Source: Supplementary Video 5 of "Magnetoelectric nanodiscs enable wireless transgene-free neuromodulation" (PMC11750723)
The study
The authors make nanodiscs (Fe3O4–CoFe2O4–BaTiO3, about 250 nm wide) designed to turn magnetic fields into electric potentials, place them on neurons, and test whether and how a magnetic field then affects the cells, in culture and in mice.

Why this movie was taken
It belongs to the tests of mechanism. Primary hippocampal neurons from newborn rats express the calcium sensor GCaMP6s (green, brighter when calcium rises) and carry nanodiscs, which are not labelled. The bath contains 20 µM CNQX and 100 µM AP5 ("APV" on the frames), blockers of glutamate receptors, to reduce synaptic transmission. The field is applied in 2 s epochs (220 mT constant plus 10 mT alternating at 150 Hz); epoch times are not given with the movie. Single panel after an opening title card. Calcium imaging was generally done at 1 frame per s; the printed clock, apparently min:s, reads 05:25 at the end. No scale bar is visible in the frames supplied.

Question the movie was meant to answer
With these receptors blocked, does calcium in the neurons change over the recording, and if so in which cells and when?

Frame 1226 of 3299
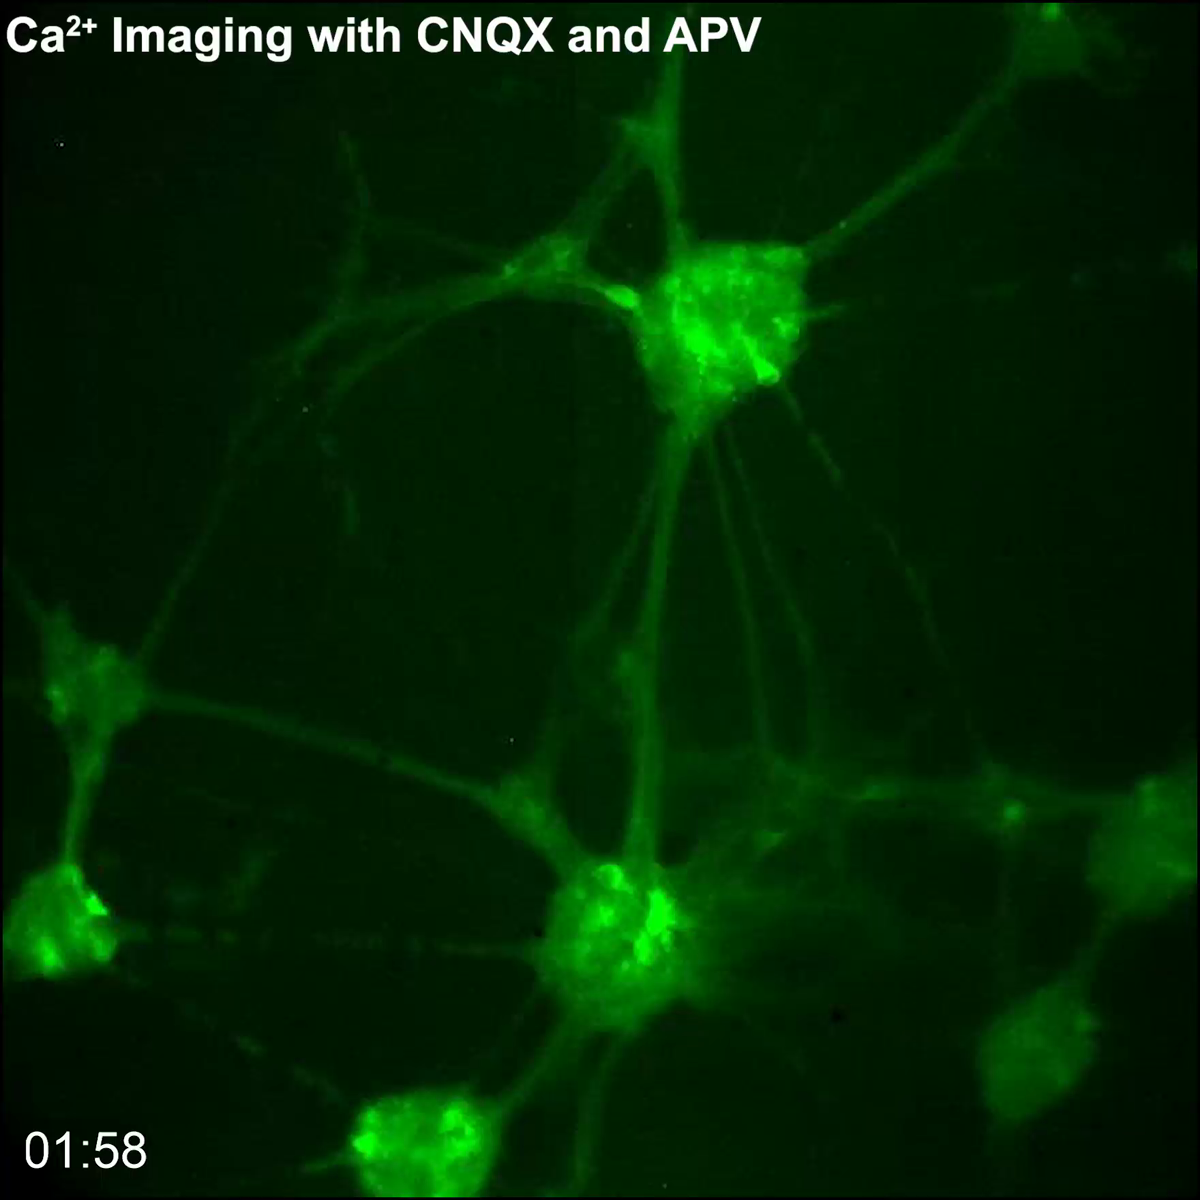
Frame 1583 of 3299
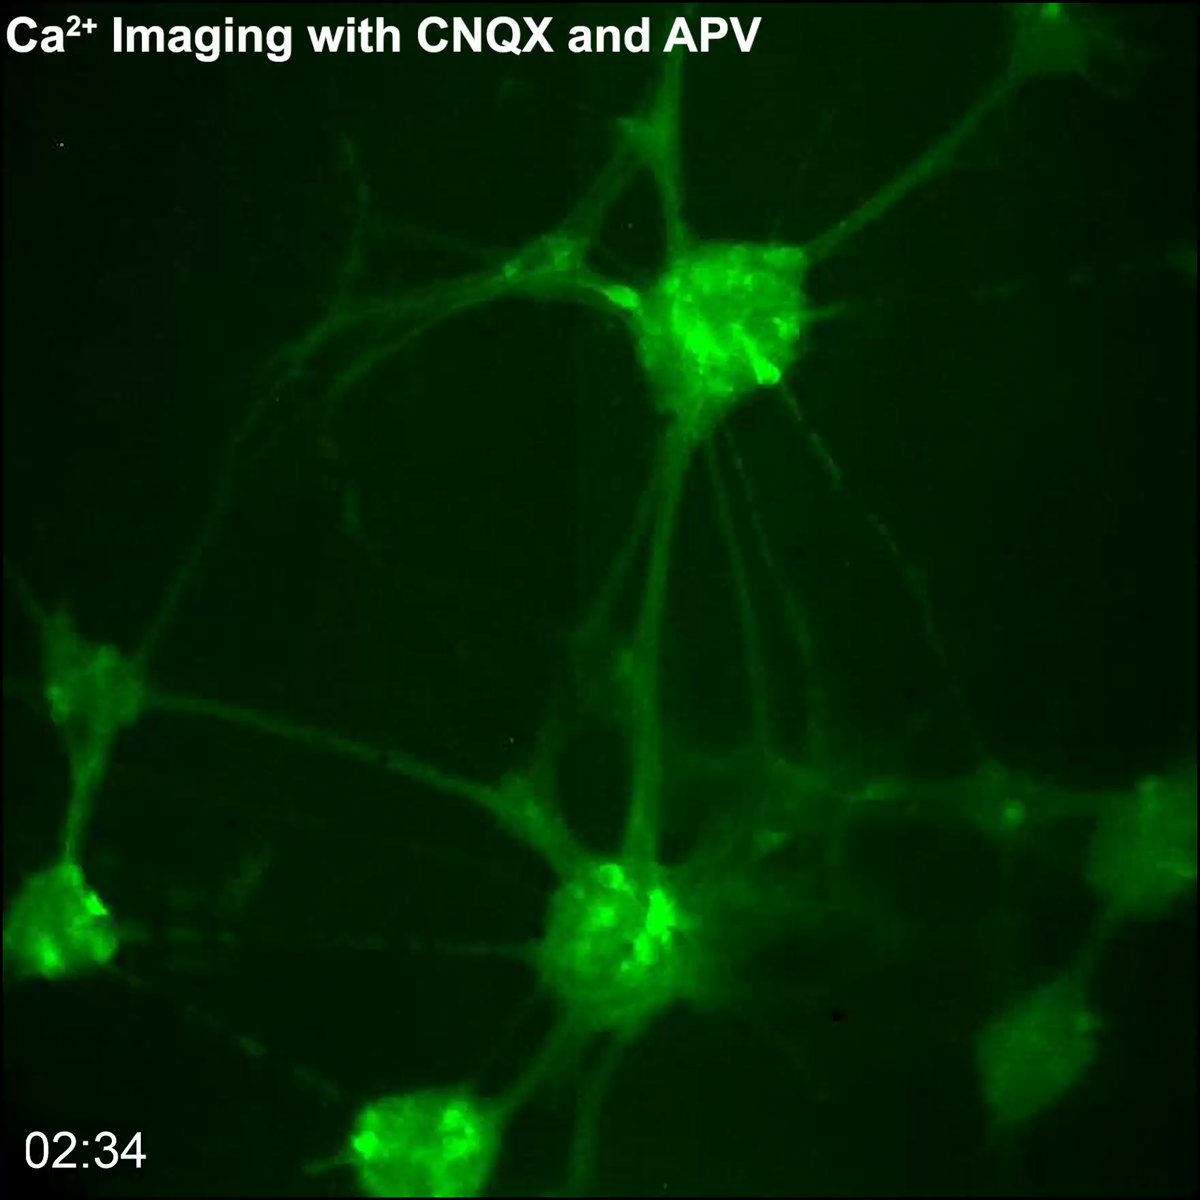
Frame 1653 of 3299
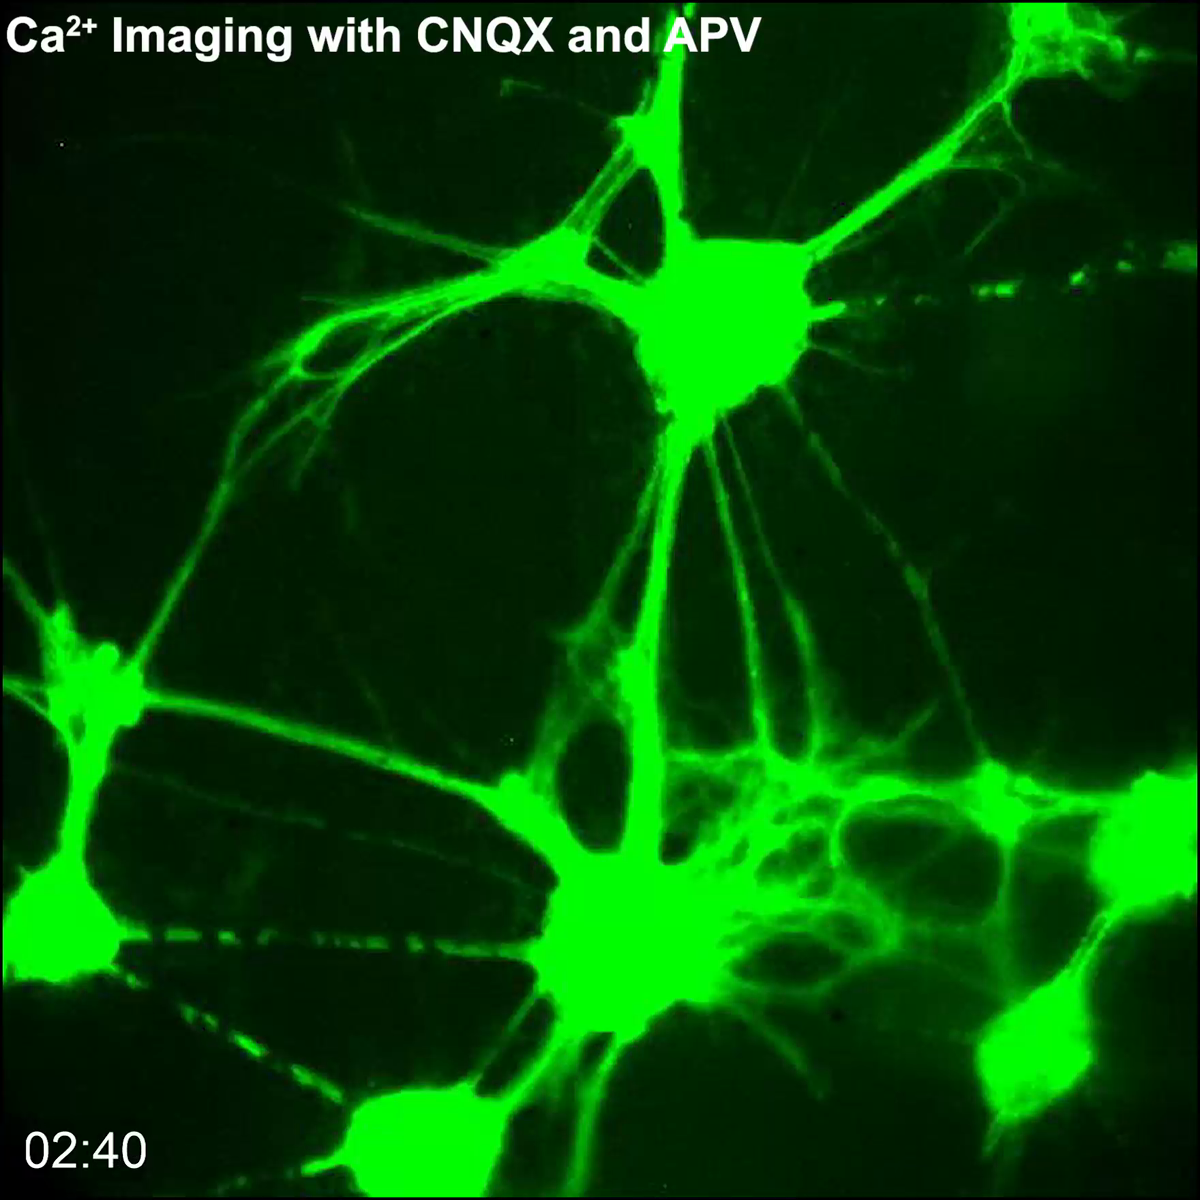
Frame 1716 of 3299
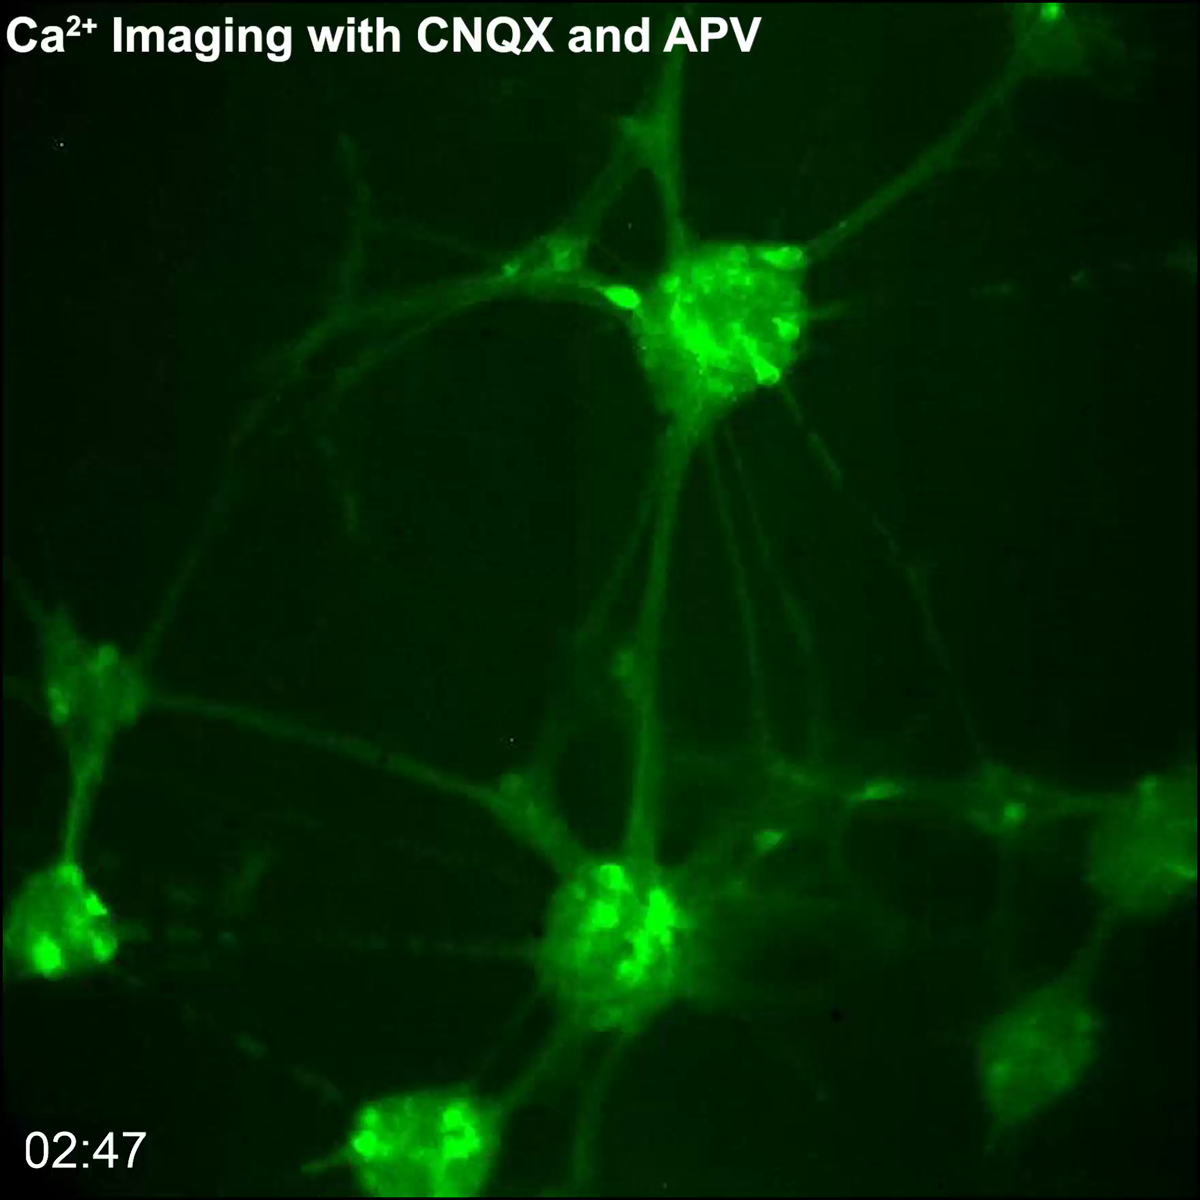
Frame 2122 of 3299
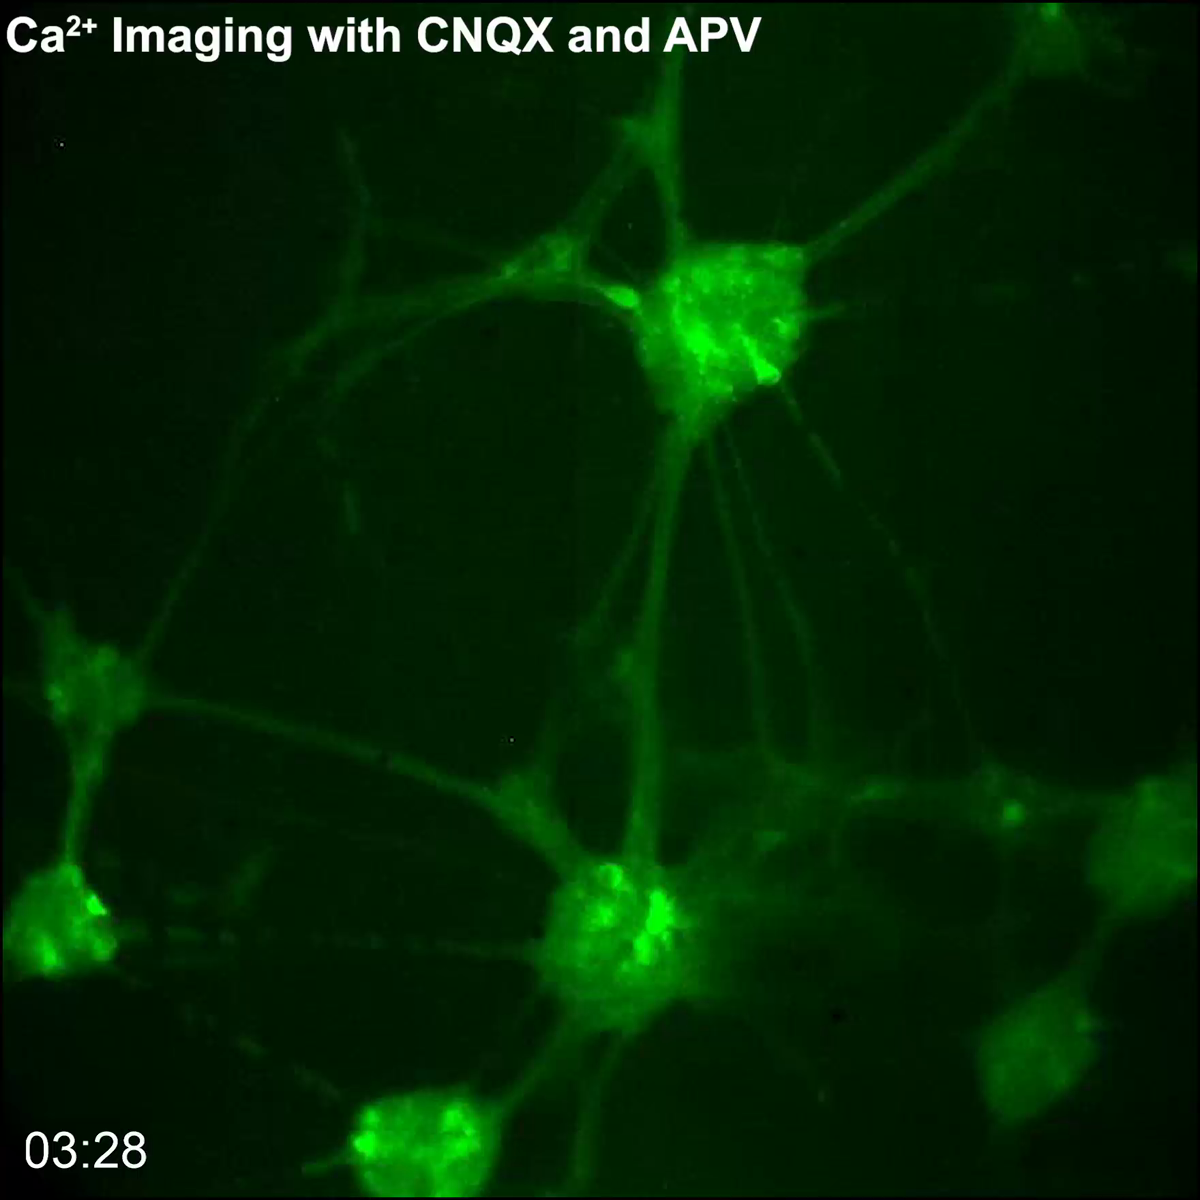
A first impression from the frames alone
Saturating, seconds-long network discharges occur in CNQX and AP5 with no field label. Seen: at 02:35-02:42, and again at 04:08-04:15, all clumps surge together, hold for seconds and shut off together. Established: blocking AMPA and NMDA receptors should silence most recurrent glutamate excitation. Inference: a different coupling probably sustains them (depolarizing GABA, gap junctions, extracellular potassium or incomplete block). Onset within about a second suits axonal spread, while the held plateau suggests a regenerative depolarization. This weakens the assumption that synchrony under these drugs means each cell was driven directly.

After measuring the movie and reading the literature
Neurons discharge together between pulses despite glutamate blockers
In one recording with the main excitatory synaptic receptors blocked, cultured neurons across the field lit up together four times with no magnetic pulse labelled; the paper's graphs show these events but the text read does not discuss them, and their cause is untested.

The first reader saw two long discharges, without a field label, in clumped hippocampal neurons under CNQX and AP5. That is confirmed: there are four such events in this one movie, and all 11 measured regions rise in each. The movie does label the field, at about 00:28, 01:58 and 03:28, between the stills supplied. The long discharges start at 02:35 and 04:08, 37 and 40 s after the second and third labels; two shorter ones follow at 04:19 and 04:32. The background hardly changes.

No test in the material examined tells us why they occur: there is no GABA-A or gap-junction blocker, no higher dose, and no drug-treated culture without discs or field.

The two long discharges last 4-7 s against 1.7-1.8 s for the one strong labelled response, and are larger. The event at 04:32 is not, and the weak epoch-1 response is itself prolonged. Flat tops are partly display clipping, though thin processes also stay bright. At one image per second all regions begin together. The right clump reaches half-height 0.8-1.3 s after the centre, but so does the left clump in the first discharge, so axonal spread across the field is only weakly supported.

The paper plots all four events: Fig. 3h peaks at about 158, 252, 260 and 271 s, off its grey bars, and Supplementary Fig. 23b shows them in a subset of cells. The text read does not comment on their timing.

The reader's caution stands in narrow form: in this culture, cells are active together without a simultaneous labelled field, so synchrony in these drugs does not prove direct drive. It does not overturn the paper, which also uses sparse cultures and a no-disc control that stays flat. In drug-free Video 3, 22 of 35 peaks are far from labels, yet 12 of 35 fall within 5 s of one, more than the 3.3 expected by chance.

Residual synaptic coupling, glutamatergic or GABA-driven, is likeliest but inferred. Bursts outlast AMPA block in some cortical cultures (PMC6742722), and GABA events survive both blockers in slices with 4-AP (PMC4364302); in other cultures AMPA block alone silences them (PMC10341462). Unlabelled events in TTX, three before any field, keep non-synaptic routes open. A delayed disc-and-field effect rests on two events and fails after epoch 1. The result is real, ordinary in kind, and plotted but undiscussed.

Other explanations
Delayed effect of field and discs, possibly through glia (about 20%; could also act as trigger for the best explanation). For: onsets 37 and 40 s after epochs 2 and 3; none of the 4 precedes epoch 2; the no-disc average is flat while disc-bearing cultures have between-epoch transients (Supplementary Fig. 18, a check, no blockers); the text describes delayed responses with glia present. Against: n = 2, nothing comparable about 40 s after epoch 1, and epoch 2 evoked nothing visible before discharge 1. Untested: field-free recording in the drugs.
Non-synaptic coupling: gap junctions, extracellular potassium, touching membranes (about 15%). For: clumps in contact, same-image onset, held depolarization, TTX-resistant events in Video 4. No direct test.
CNQX's own partial-agonist depolarization (about 5%): known elsewhere (PMC5481940, abstract only); untested here.
Unlabelled epoch or editing fault (about 3%): Fig. 3h marks only three epochs, at about 30, 117 and 206 s, agreeing with the labels.
Lamp, focus or display artefact (about 2%): background nearly unchanged, and the paper's own traces show the events.

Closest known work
Nearest: PMC11750723 (source, passages and figures opened) plots these very discharges. Left as new: only the remark that 4 of this movie's discharges are off-epoch, with widths and timing.
PMC6742722 (opened): rat cortical cultures; bursts persist and lengthen under AMPA block, with superbursts of about 100 s in two cultures. Same: seconds-long bursts under a glutamate antagonist. Different: NMDA receptors working; it cites abolition by 20 uM CNQX in E18 hippocampal cultures.
PMC4364302 (opened): CNQX + D-APV; bicuculline-sensitive synchronous depolarizing GABA events at about 0.009 Hz. Same blockers. Different: neocortical slice with 4-AP, few action potentials.
PMC7954330 (opened): hippocampal slices with AMPA, NMDA and GABA antagonists in low magnesium still discharge synchronously, blocked by mecamylamine. Different: slices, faster rate.
PMC10341462 (opened): hippocampal cultures; NBQX abolishes bicuculline-induced synchronous calcium oscillations. Counterexample.
PMC7198714 (opened): CNQX abolishes bursts in spinal cultures. Counterexample.
PMC3158756 (opened): GABA-A agonist effects in newborn hippocampal cultures (calcium at DIV 1-3, voltage at DIV 3-11), reported as depolarizing; no network bursts tested.

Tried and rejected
Unlabelled epoch: labels and Fig. 3h bars agree on three. Lamp or focus change: background flat. Clipping as sole cause of the plateau: unclipped pixels also stay high. Spread across the field from one side: not supported, since onsets share one image and the left clump also lags in discharge 1. Strict delay after the field: absent after epoch 1. "TTX removes unlabelled events": withdrawn, since small ones remain. "The field does nothing": not supported in Video 3, where 12 of 35 peaks fall within 5 s of a label against about 3.3 for uniformly placed peaks (2,000 draws; peaks are clustered, so indicative only). Searches 18-20, 27-29 and 34-36 gave no exact match.

